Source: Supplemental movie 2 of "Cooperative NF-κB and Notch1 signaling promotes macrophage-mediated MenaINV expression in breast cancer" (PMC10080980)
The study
The authors ask how contact with macrophages changes gene expression in breast cancer cells. They study two signalling pathways, NF-κB and Notch1, using cultured tumour cells, co-cultures with macrophages and mouse tumours.

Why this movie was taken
It is one of a set comparing vehicle control, TNFα, Jagged1 (a Notch1 ligand), and TNFα plus Jagged1. This one is TNFα alone, 10 ng/ml. It shows one representative MDA-MB-231 human breast cancer cell, serum starved overnight, stably expressing GFP fused to p65, an NF-κB transcription factor. Green is GFP-p65; its distribution between cytoplasm and nucleus is the readout of NF-κB activity. There is no separate nuclear marker. One pre-treatment image was taken, TNFα was added, and after 10 min of imaging it was washed out and replaced with minimal medium. Live epifluorescence, 40x objective, single panel, about one image every 2.5 min for 240 min (111 frames in the file, so the exact interval is unsure). No clock or scale bar is visible in the first and last frames.

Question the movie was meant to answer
Does the distribution of GFP-p65 within the cell change over the four hours, and if so when and how?

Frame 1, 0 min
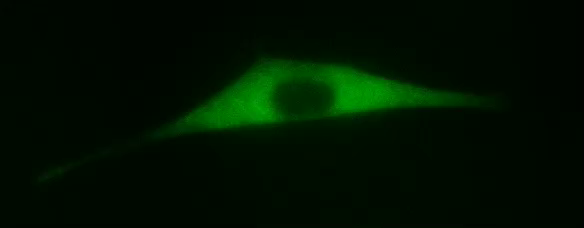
This MDA-MB-231 breast cancer cell is holding NF-κB in its resting state, with GFP-p65 filling the cytoplasm and largely kept out of the large central oval, which must be the nucleus although no marker confirms it. The faint signal over the nucleus may be cytoplasm above and below it, since epifluorescence collects out-of-focus light. The cell is stretched into a mesenchymal-like spindle with two tapering processes, typical of this line.

In other cells, p65, usually paired with p50, is retained in the cytoplasm by IκB proteins, which mask its nuclear localisation signal and, in IκBα's case, also promote export. TNFα binding to TNFR1 activates the IKK complex, which phosphorylates IκBα and marks it for proteasomal destruction, so freed p65 enters the nucleus, usually within tens of minutes. There it switches on target genes including the one for IκBα, whose new protein pulls p65 back out.

The experiment probes that loop with a 10-minute TNFα pulse: does p65 enter, how long does it stay, and does it return or cycle? This frame is probably the pre-treatment image. MDA-MB-231 cells are known for some constitutive NF-κB activity, but strong exclusion here, after serum starvation, suggests little p65 is nuclear at baseline.

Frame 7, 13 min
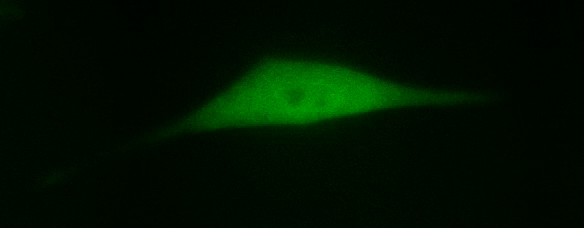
The cell has answered TNFα by moving GFP-p65 into its nucleus, after a delay and then quickly. p65 stayed excluded through about 7 min, with the nucleus about a quarter as bright as the cytoplasm. It began to seep in at 9 min, had part-filled the nucleus by 11 min (about 0.6 of cytoplasm), and by 13 min was at least as bright there as in the cytoplasm. Two dark spots, probably nucleoli that p65 does not enter, now stand out inside the filled nucleus. They support the oval being the nucleus and argue that the signal comes from within it, not just from cytoplasm above or below or a focus shift.

The lag probably covers receptor signalling, IKK activation and destruction of enough IκBα to unmask p65's localisation signal, after which importins carry it through the nuclear pores. The cytoplasm dims as the nucleus fills while total GFP signal from the cell stays nearly constant, so existing protein has relocated and bleaching is not needed to explain it. The largest step, from 11 to 13 min, falls when washout is due; a pause there for the medium change would make it look faster than it was. Cell shape barely changes. The question becomes how long p65 stays.

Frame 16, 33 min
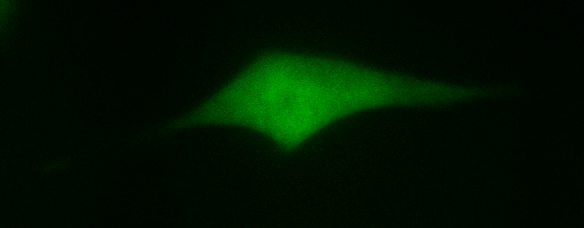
The cell is keeping p65 in its nucleus well after the planned washout, so the response outlasts the 10-minute TNFα pulse. Entry slows after 13 min but does not stop: the nucleoplasm brightens by about a tenth through 33 min, while the cytoplasm toward the thicker process dims, taking the nucleus from near-even to modestly brighter than the cytoplasm on either side. Some of that excess may be thickness, because the cell body is changing shape and is thickest there. Probably IKK activity outlasts the ligand, through bound or internalised receptors, while newly made IκBα is still too scarce to pull p65 out; in other cells that takes roughly 30 to 60 min.

The nucleoli grow fainter, most so around 26 to 28 min, but this does not show export, because the nucleoplasm around them is brightening, not dimming; more p65 above and below them or a shift in focus could hide them.

The cell also builds a third protrusion beside the nucleus. A small corner appears by about 20 min, carries a faint thin extension at 26 min, and becomes a broad point by 33 min. The concave edges beside it suggest a cortex under tension between adhesions. TNFα, fresh medium or ordinary motility could each explain it. GFP-p65 brightness there probably reflects local thickness.

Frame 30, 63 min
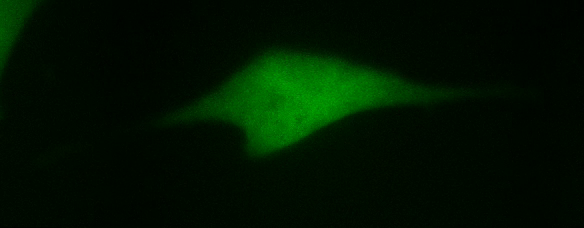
The cell still holds much of its p65 in the nucleus 50 minutes after the planned washout, but the balance may be starting to tip back. The nucleoli reappear as dark spots by 37 min and are clearest around 44 to 48 min, so p65 still fills the nucleoplasm around them; their earlier fading was therefore probably focus or cell thickness. From about 52 min the area around the nucleoli looks slightly dimmer than the cytoplasm beside and above it, and by 63 min a faint brighter band borders it. This fits early export, with newly made IκBα probably binding p65 and carrying it out, at about the time seen in other cells. The difference is small, and cell thickness could produce it, so a returning dark nucleus would be the test.

The third protrusion broadens from a point into a blunt lobe, its tip shifting toward the cell's fainter process, probably as adhesions there are remodelled. A neighbouring cell also moves or spreads further into view.

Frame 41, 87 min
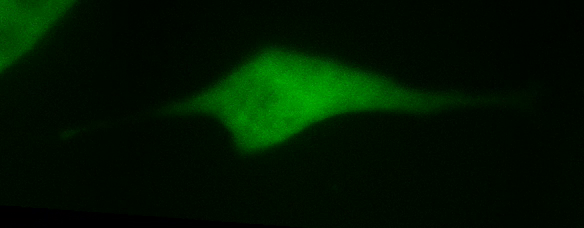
The cell appears to be slowly moving p65 back out of its nucleus, far more slowly than it went in, but the shift is small so far. The nucleoplasm around the larger nucleolus keeps nearly the same brightness from 63 to 87 min while cytoplasm toward the thicker process brightens, so the nucleus falls from about nine-tenths of that cytoplasm to slightly below. The dim zone around the nucleolus therefore stands out more by contrast than by its own loss of signal. This is consistent with export, probably by resynthesised IκBα as IKK activity fades, but cytoplasm thickening on that side could produce it too. Much p65 remains, because the smaller nucleolus still shows faintly and the dark resting nucleus has not returned.

The fainter process condenses its tip into a small bright spot by 79 min, then draws it toward the body between 83 and 87 min. That probably reflects a weakening adhesion and contraction along the thin shaft.

The neighbour also spreads further into view from about 74 min. The frame begins to tilt then through image alignment, but the tilt lifts that side of the view, which would carry the neighbour's lower edge up and away, whereas that edge moves down, so at least part of the advance is probably the neighbour's own.

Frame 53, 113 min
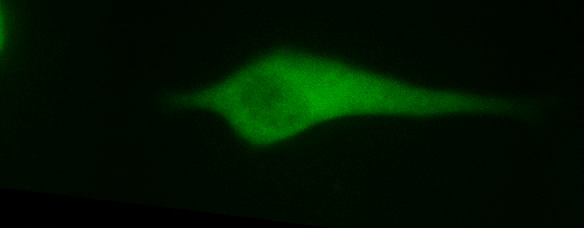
The cell is now clearly returning p65 to its cytoplasm. The dim area around the larger nucleolus spreads through about 105 min, and by 113 min most of the nucleus shows as an oval darker than the cytoplasm around it. This is the test I set at 63 min, and it favours export over thickness alone, probably by resynthesised IκBα outcompeting residual IKK activity. Return is incomplete: nucleoli still look darker than the nucleoplasm, so some p65 remains. A change in shape or focus may sharpen the last step.

The fainter process lets go and retracts, fastest between 92 and 100 min, its bright tip ending as a short stub. Its adhesion probably failed under contractile tension. The blunt lobe then rounds off and the opposite process thickens, suggesting a more polarised cell.

Between 109 and 113 min the neighbour's broad edge gives way to a small, bright, curved one. It probably retracted or rounded up, since the frame's tilt changes too little to explain it.

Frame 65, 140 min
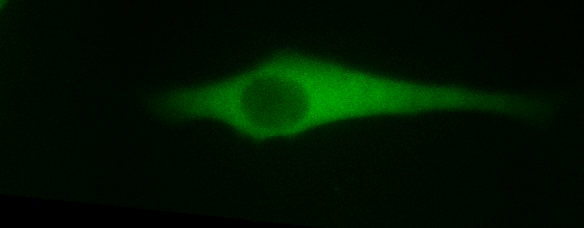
The cell has now moved most of its p65 back to the cytoplasm, though the return is not quite finished about two hours after the TNFα pulse. The nucleoplasm darkens steadily, its boundary sharpens between about 122 and 131 min, and by 140 min the nucleus is a dark oval at about 0.35 of the cytoplasm's brightness, against about 0.25 at rest. The nucleoli fade because the nucleoplasm around them has dimmed to nearly their level, which thickness alone would not explain. Out-of-focus cytoplasmic light contributes to what remains.

Export has thus taken over an hour, against a few minutes for most of the entry. New IκBα, whose complexes with p65 leave through an exportin in other cells, has probably prevailed as IKK activity fell. In neuroblastoma cells given a 5-minute pulse of the same TNFα dose, IκBα is lowest at 20 min and peaks at about 125 min (PMC4935804), which suits the timing of export here. A second entry would now indicate cycling.

The retracted stub regrows into a broader process, while the former lobe flattens, restoring a two-ended spindle. The neighbour's bright edge slips out of view by 118 min and only a sliver shows again from about 127 min, so it has probably pulled back rather than left.

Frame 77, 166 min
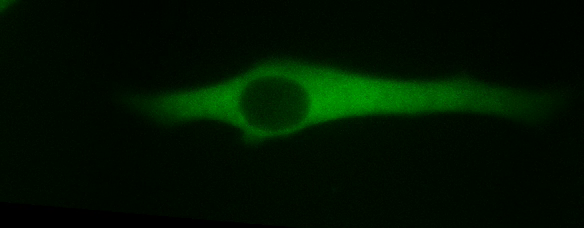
The cell keeps clearing p65 from its nucleus and shows no second entry. The nuclear oval darkens evenly, reaching its resting brightness relative to cytoplasm at about 155 min and going somewhat below it by 166 min (about 0.19 against 0.24 at the start), while cytoplasm toward the thicker process stays bright, so bleaching alone cannot explain it. No nucleoli stand out now, as expected if little p65 is left around them. The part of the darkening that goes beyond the resting level may come from the cell flattening, which would leave less glowing cytoplasm above and below the nucleus, or from tighter exclusion than at the start.

IκBα has probably been rebuilt enough to hold p65 outside. In other cells, continuous TNFα can drive repeated entries about 100 min apart, whereas a single 5-minute pulse gave one synchronous round of IκBα loss (PMC4935804). This cell so far fits the single response.

The cytoplasm beside the nucleus narrows as the thicker process broadens and the regrown one lengthens, probably as cytoplasm spreads outward along both. A small new protrusion also forms beside the nucleus, first as a fine spike at about 142 min and then broadening from about 157 min.

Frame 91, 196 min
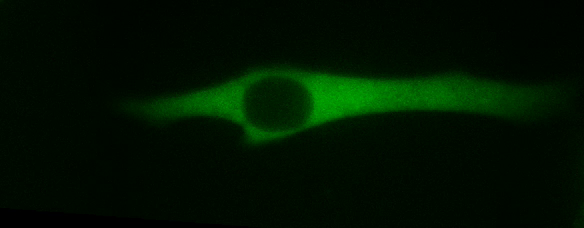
The cell is holding NF-κB off again: the nucleus darkens slightly more until about 177 min, then stays evenly dark to 196 min at about 0.14 of the cytoplasm's brightness, with no nucleoli outlined by returning p65. Clearance has therefore levelled off, at a level below the 0.24 seen before TNFα. The nucleus looks darker than at rest either because the spread cell has less cytoplasm above and below it, or because less p65 remains inside; epifluorescence cannot separate these.

A steady distribution need not mean idle molecules. In other cells, p65 bound to IκBα keeps shuttling through the pores, with export outpacing import. If IKK has fallen quiet here, rebuilt IκBα would probably be stable enough to maintain that balance. A second entry at the roughly 100-minute spacing seen under continuous TNFα would probably have appeared by now. Its absence fits a single response to a brief pulse, but cannot show whether the cell is refractory or simply no longer stimulated.

The cytoplasmic rim opposite the small protrusion thins gradually, and the protrusion sharpens into a corner between concave edges, probably anchored by an adhesion under cortical tension. The sliver of the first neighbour leaves view by about 188 min, and a different, dimmer cell begins to show beyond the thicker process at about 196 min.

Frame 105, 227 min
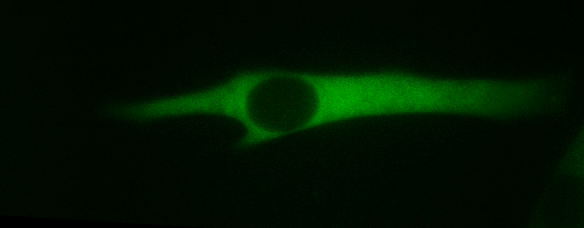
The cell keeps NF-κB switched off: the nucleus stays evenly dark through 227 min, with no nucleoli outlined by p65, beside cytoplasm that remains bright. About 50 minutes of stable exclusion since clearance levelled off strengthens the reading of a single response. It fits rebuilt IκBα holding p65 in balance with little IKK activity, though GFP-p65 shows neither protein directly. Target transcripts and proteins made during the nuclear phase could outlast it, but this reporter cannot show them.

The cell continues to remodel its edge without disturbing that distribution, so shape change alone is not moving p65. The small protrusion beside the nucleus draws out into a sharper, longer point, and the thinner process becomes more slender, both probably pulled between adhesions and a tense cortex. A low bulge on the thicker process fades, and another appears nearer the nucleus around 212 to 216 min, perhaps a ruffle moving rearward or a new one.

The second neighbour, on the opposite side from the first, spreads further into view beyond the thicker process. From about 214 min it shows a dim area between two brighter ones, which could be a nucleus without p65 or just a thin sheet between thicker parts, so its NF-κB state cannot be read.

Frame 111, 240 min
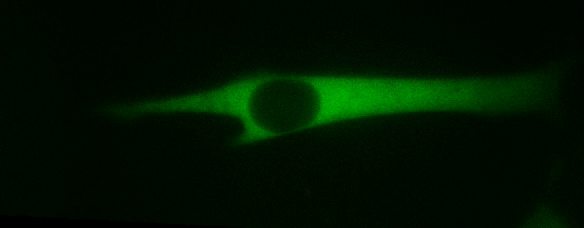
The cell ends the movie with NF-κB still off: GFP-p65 stays excluded from an evenly dark nucleus through 240 min, with no second entry. Over four hours p65 made one excursion, entering mostly at about 9 to 13 min, peaking around 35 to 40 min, staying substantially nuclear until about 96 min, and then leaving steadily to reach its resting distribution at about 155 min and a slightly darker plateau from about 177 min. That asymmetry fits rapid IκBα destruction followed by slower loss of IKK activity and IκBα resynthesis, although neither was measured. The vehicle-treated cell filmed for the same study keeps its nucleus dark throughout its shorter movie, which supports TNFα as the cause, but one cell per condition cannot show how typical this is.

The cell keeps reshaping around this stable distribution. The thinner process becomes more slender, the bulge near the nucleus smooths away, and the thicker process otherwise keeps its width while its far end flares faintly, probably as a thin, adherent edge under tension.

The second neighbour's broad edge withdraws between 227 and 229 min, probably a quick retraction, leaving only a small part in view.

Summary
In this cell, NF-κB works as a feedback loop that a brief TNFα pulse pushes through one visible cycle. At rest (0 min), GFP-p65 fills the cytoplasm and is excluded from the nucleus, where IκB proteins hold it in other cells. It begins entering at about 9 min and reaches roughly cytoplasmic brightness by 13 min, probably after IKK triggers IκBα destruction, then becomes modestly brighter than flanking cytoplasm by 33 to 39 min. Much p65 remains nuclear until about 96 min, well after the planned washout, with nucleoli visible as dark spots. Export is hinted at from about 50 min, clear by 113 min, back to the resting distribution at about 155 min and complete by about 177 min, probably as IKK quietens and new IκBα accumulates. The nucleus then stays dark to 240 min, darker than at the start. Meanwhile the cell forms a lobe beside the nucleus, retracts its fainter process, fastest at 92 to 100 min, regrows it, and broadens the opposite one. Two neighbours pass at the edges of view: one until about 188 min, the other, on the opposite side, from about 196 min.

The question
Yes: GFP-p65 moves from cytoplasm to nucleus and back once. The nucleus is about 0.24 as bright as the cytoplasm at 0 min, 1.1 at 13 min, 1.3 at 35 to 39 min, 0.9 at 63 min, 0.66 at 113 min, 0.35 at 140 min and 0.14 from 177 to 240 min. The movie answers whether and how clearly for this cell, but when only partly. The start of export is blurred by cell thickness and out-of-focus light, the frame interval is uncertain, and the largest entry step falls where the medium change may have interrupted imaging. No second entry appears. The study's vehicle-treated cell keeps its nucleus dark (ratio 0.2 to 0.3) and its Jagged1-alone cells show no comparable early entry, which supports TNFα as the cause. The cell given both stays strongly nuclear to the end of its movie. With one representative cell per condition, these movies cannot establish how typical each response is.

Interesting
The nucleus ends rounder and larger in outline, with a sharper border, than at 0 min: its area grows by about 60 per cent, mostly before 130 min. The cell could have flattened or swollen its nucleus as it spread, but focus or lingering signal at its edges could add to this. I am fairly sure of the outline and unsure of the cause. Confocal volumes with a DNA or lamin marker, alongside vehicle, would test it.

The cell starts with the nucleus between two processes and ends with it near the thinner one, behind a long, broad process. This suggests front-rear polarisation, beginning around the retraction during p65 export. The shape change is clear; a link to NF-κB is speculative. Tracking many cells with an IKK inhibitor or vehicle would test it.

p65 only modestly exceeds cytoplasmic brightness in the nucleus here (about 1.3), whereas the cell given TNFα plus Jagged1 reaches 2.4 to 3. The reporter and optics therefore do not cap enrichment; Jagged1 could be strengthening retention, or this cell may simply respond less. I am fairly sure of the difference between these two cells and unsure of its cause. Ratios from many cells per condition, with and without CRM1 inhibition, would separate these explanations.

